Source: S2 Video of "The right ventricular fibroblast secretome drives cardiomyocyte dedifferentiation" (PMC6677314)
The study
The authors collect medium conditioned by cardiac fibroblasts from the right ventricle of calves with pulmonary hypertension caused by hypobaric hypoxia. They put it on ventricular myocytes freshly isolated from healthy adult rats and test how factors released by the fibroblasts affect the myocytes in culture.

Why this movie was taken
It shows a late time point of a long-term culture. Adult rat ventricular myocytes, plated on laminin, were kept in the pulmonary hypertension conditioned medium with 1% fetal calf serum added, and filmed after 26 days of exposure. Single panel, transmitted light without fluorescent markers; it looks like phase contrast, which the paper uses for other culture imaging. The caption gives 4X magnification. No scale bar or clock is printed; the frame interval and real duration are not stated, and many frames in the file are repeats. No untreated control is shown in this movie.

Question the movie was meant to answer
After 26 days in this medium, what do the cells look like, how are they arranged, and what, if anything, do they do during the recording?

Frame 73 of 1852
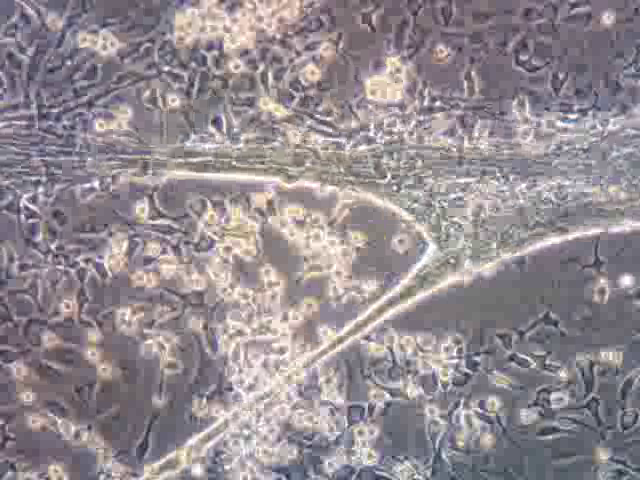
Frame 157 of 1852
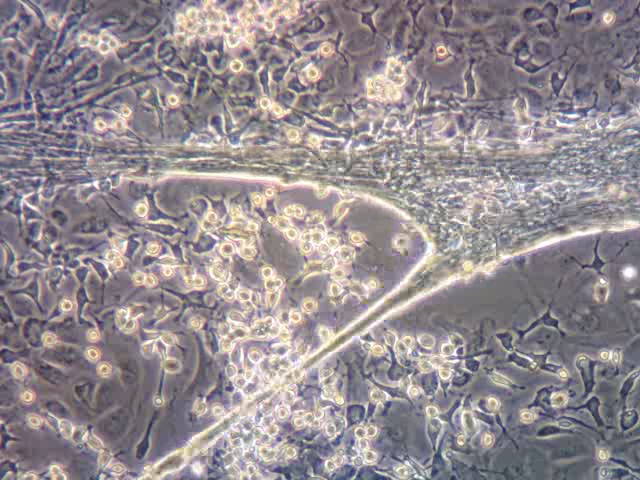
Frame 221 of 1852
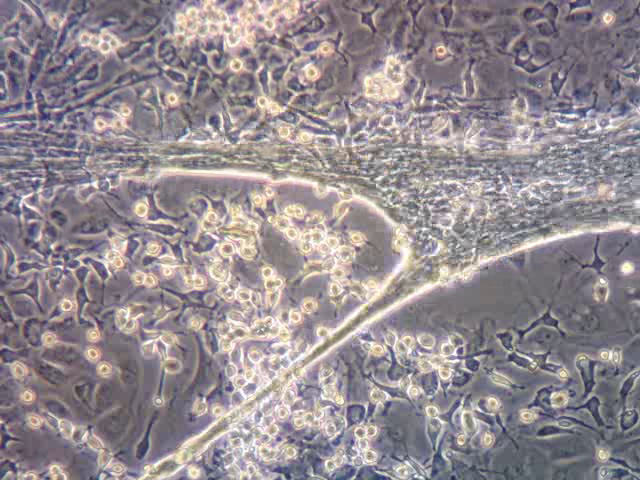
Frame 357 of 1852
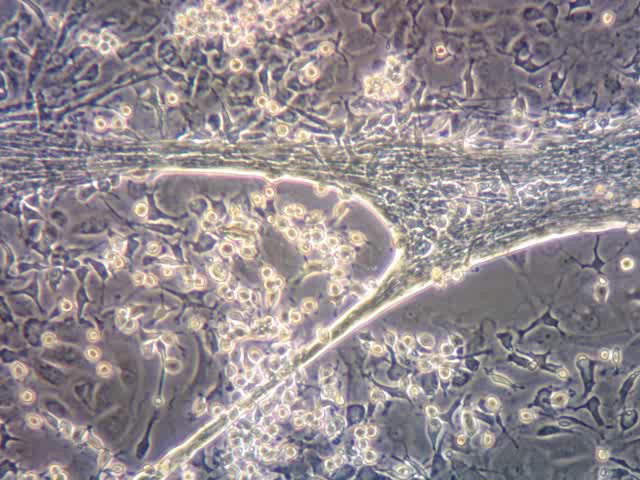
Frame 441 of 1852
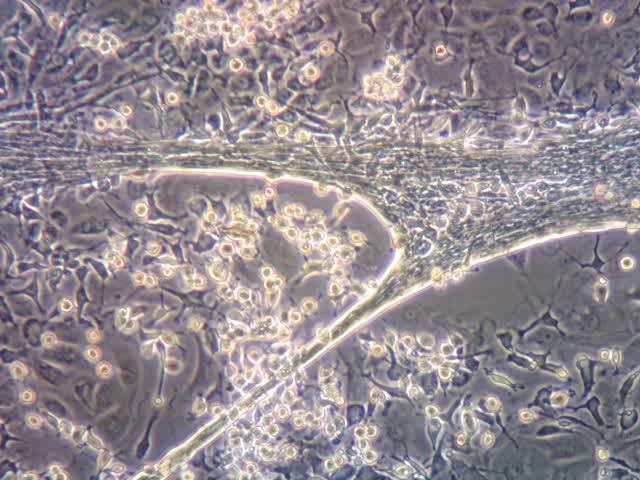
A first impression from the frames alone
The cord behaves as a contractile body in series with stretched, tendon-like arms. Seen: in full pulls (73, 157, 218, 586, 1792) the fork moves toward the broad side. My notes estimated about 8% shortening in the broad side and about 7% lengthening in the upper strand, and the narrow arm looks straighter and thinner. At rest the broad side near the fork is a mesh of cells, while the upper strand and arm show long parallel elements. Inference: the culture may have sorted itself into a myocyte-rich contractile belly and more passive load-bearing cables, a division of labour nobody imposed. Alternatively, every part contracts and the weaker parts are simply overpowered.

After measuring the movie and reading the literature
Beating heart-cell cord shortens and stretches in patches
In seven of seven full beats measured in one cord of cultured rat heart cells, one strand stretched by about 9% and two patches of the broad part shortened by 7–10%, while the middle of the broad part and the narrow arm mostly slid along, so the cord does not divide neatly into a contracting belly and stretched tendons.

After 26 days in fibroblast-conditioned medium, cells from adult rat heart muscle have formed a forked cord that pulls 20 times in the file while the dish stays still. The first reader proposed a contractile belly, the broad side, pulling on stretched, tendon-like arms. The decisive tests (staining, calcium imaging, cutting an arm) cannot be run here, so what follows is about length changes in one cord, not about which cells contract.

I compared seven full pulls with their own rest frames; rest frames compared with each other differ by at most 0.07%. The upper strand lengthens by 9.2%, in 7 of 7. The broad side is patchy: its lower edge by the fork shortens by 6.8% and its far upper part by 10.4%, while its upper part by the fork lengthens by 5.8%, each in 7 of 7. Its middle changes by only 1% while being carried about 15 pixels. A second grid gave the same signs with smaller values, so signs are firmer than sizes.

The narrow arm shows little stretch: 0.6–1.7% between two bead landmarks in the 8 of 20 pulls where both had moved nearly fully, a choice made after seeing the data. Two other frames read +2.8% and +3.4%, eight read shorter, and two failed. The arm looks thinner near the fork because its taper slides past.

The left edge moves left, away from the broad side, in 20 of 20 pulls. Something there pulls or recoils, so the strand lies between opposing movements.

One test favours the first reader: across the whole cord, lengthening goes with aligned texture (rho 0.48), mostly because of the upper strand. Inside the broad side there is no clear relation (rho 0.13). In partly contracted frames the arm seems to lag, but the delay follows image row and reverses on relaxation, as a slow camera readout would give; I claim no timing.

I favour an uneven beating tissue pulled from more than one side (about 55%), over belly and tendons (about 25%) or an engine outside the right edge (about 17%).

The paper reports autonomous beating and increasingly structured islands; no strain measurement was found, and no figure viewed shows such a cord. The other movie shows separate cells and cannot test it. Shortening and stretched zones in one beating strip are known from injured engineered heart tissue, PMC11888419. What remains new is modest: one uninjured, self-formed example.

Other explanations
(1) Contractile belly with passive tendon-like arms (about 25%). FOR: the most aligned segment, the upper strand (median alignment 0.68), stretches most, and the whole-cord texture correlation has the predicted sign; a nearly inextensible arm is also what a stiff tendon would look like. AGAINST: the broad side by the fork lengthens in 7 of 7, its middle mostly translates, and the arm shows little stretch in the 8 matched pulls.
(2) The main engine lies beyond the right edge and much of the visible cord is towed (about 17%). FOR: strongest shortening is at the far upper right and the middle moves almost as a block. AGAINST: local shortening at the fork's lower edge, 7 of 7.
(3) Artefact of tracking or compression (about 3% for the full-pull signs; magnitudes are less sure, see observation). FOR: compression blocks are visible in pulled frames. AGAINST: rest pairs at most 0.07%, same signs in 7 of 7.
Intermediate frames are a separate matter: in partial frames the fraction of full displacement follows image row (0.67–0.78 at y150, about 0.2 at y270, 0 at y470 in frame 149) and reverses on relaxation. A slow bottom-first camera readout would do this; a real delay from strand to arm is not excluded. No timing is claimed.

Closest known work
PMC11888419 (opened, keyword passages): engineered heart tissues of neonatal rat cells with a cryowound; remote zones shorten while the wounded zone is stretched each beat, by image correlation. Same: shortening and stretched zones in one beating strip. Differs: imposed injury, neonatal cells. Left as new: the same kind of pattern in one uninjured, self-formed cord from adult rat myocytes. PMC6895104 (opened, keyword passages): strain maps of beating cardiomyocyte tissue with tensile and compressive strain; same kind of measurement, no branched cord seen. PMC13574337 (abstract opening only): uneven sarcomere motion within single stem-cell cardiomyocytes. PMC5161327 (abstract opening only): adult rat ventricular cells changing shape in serum culture. Six searches returned no self-formed cord with tendon-like arms.

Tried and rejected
Dense optical flow underestimated motion in strand and arm and was replaced by template matching (a check against 5, 7). Matching along the arm was upset by cells around it and motion along its edge; two bead landmarks replaced it. The first fork-bead reading was cut off by a 30 px search limit and redone. Activation order from partial frames rejected because delay follows image row. Points at x=616 ignored because the frame edge limits the match. A single broad-side average (about +0.5%) hid opposite signs. My earlier statement that texture does not predict strain was tested and narrowed: true inside the broad side, not over the whole cord.

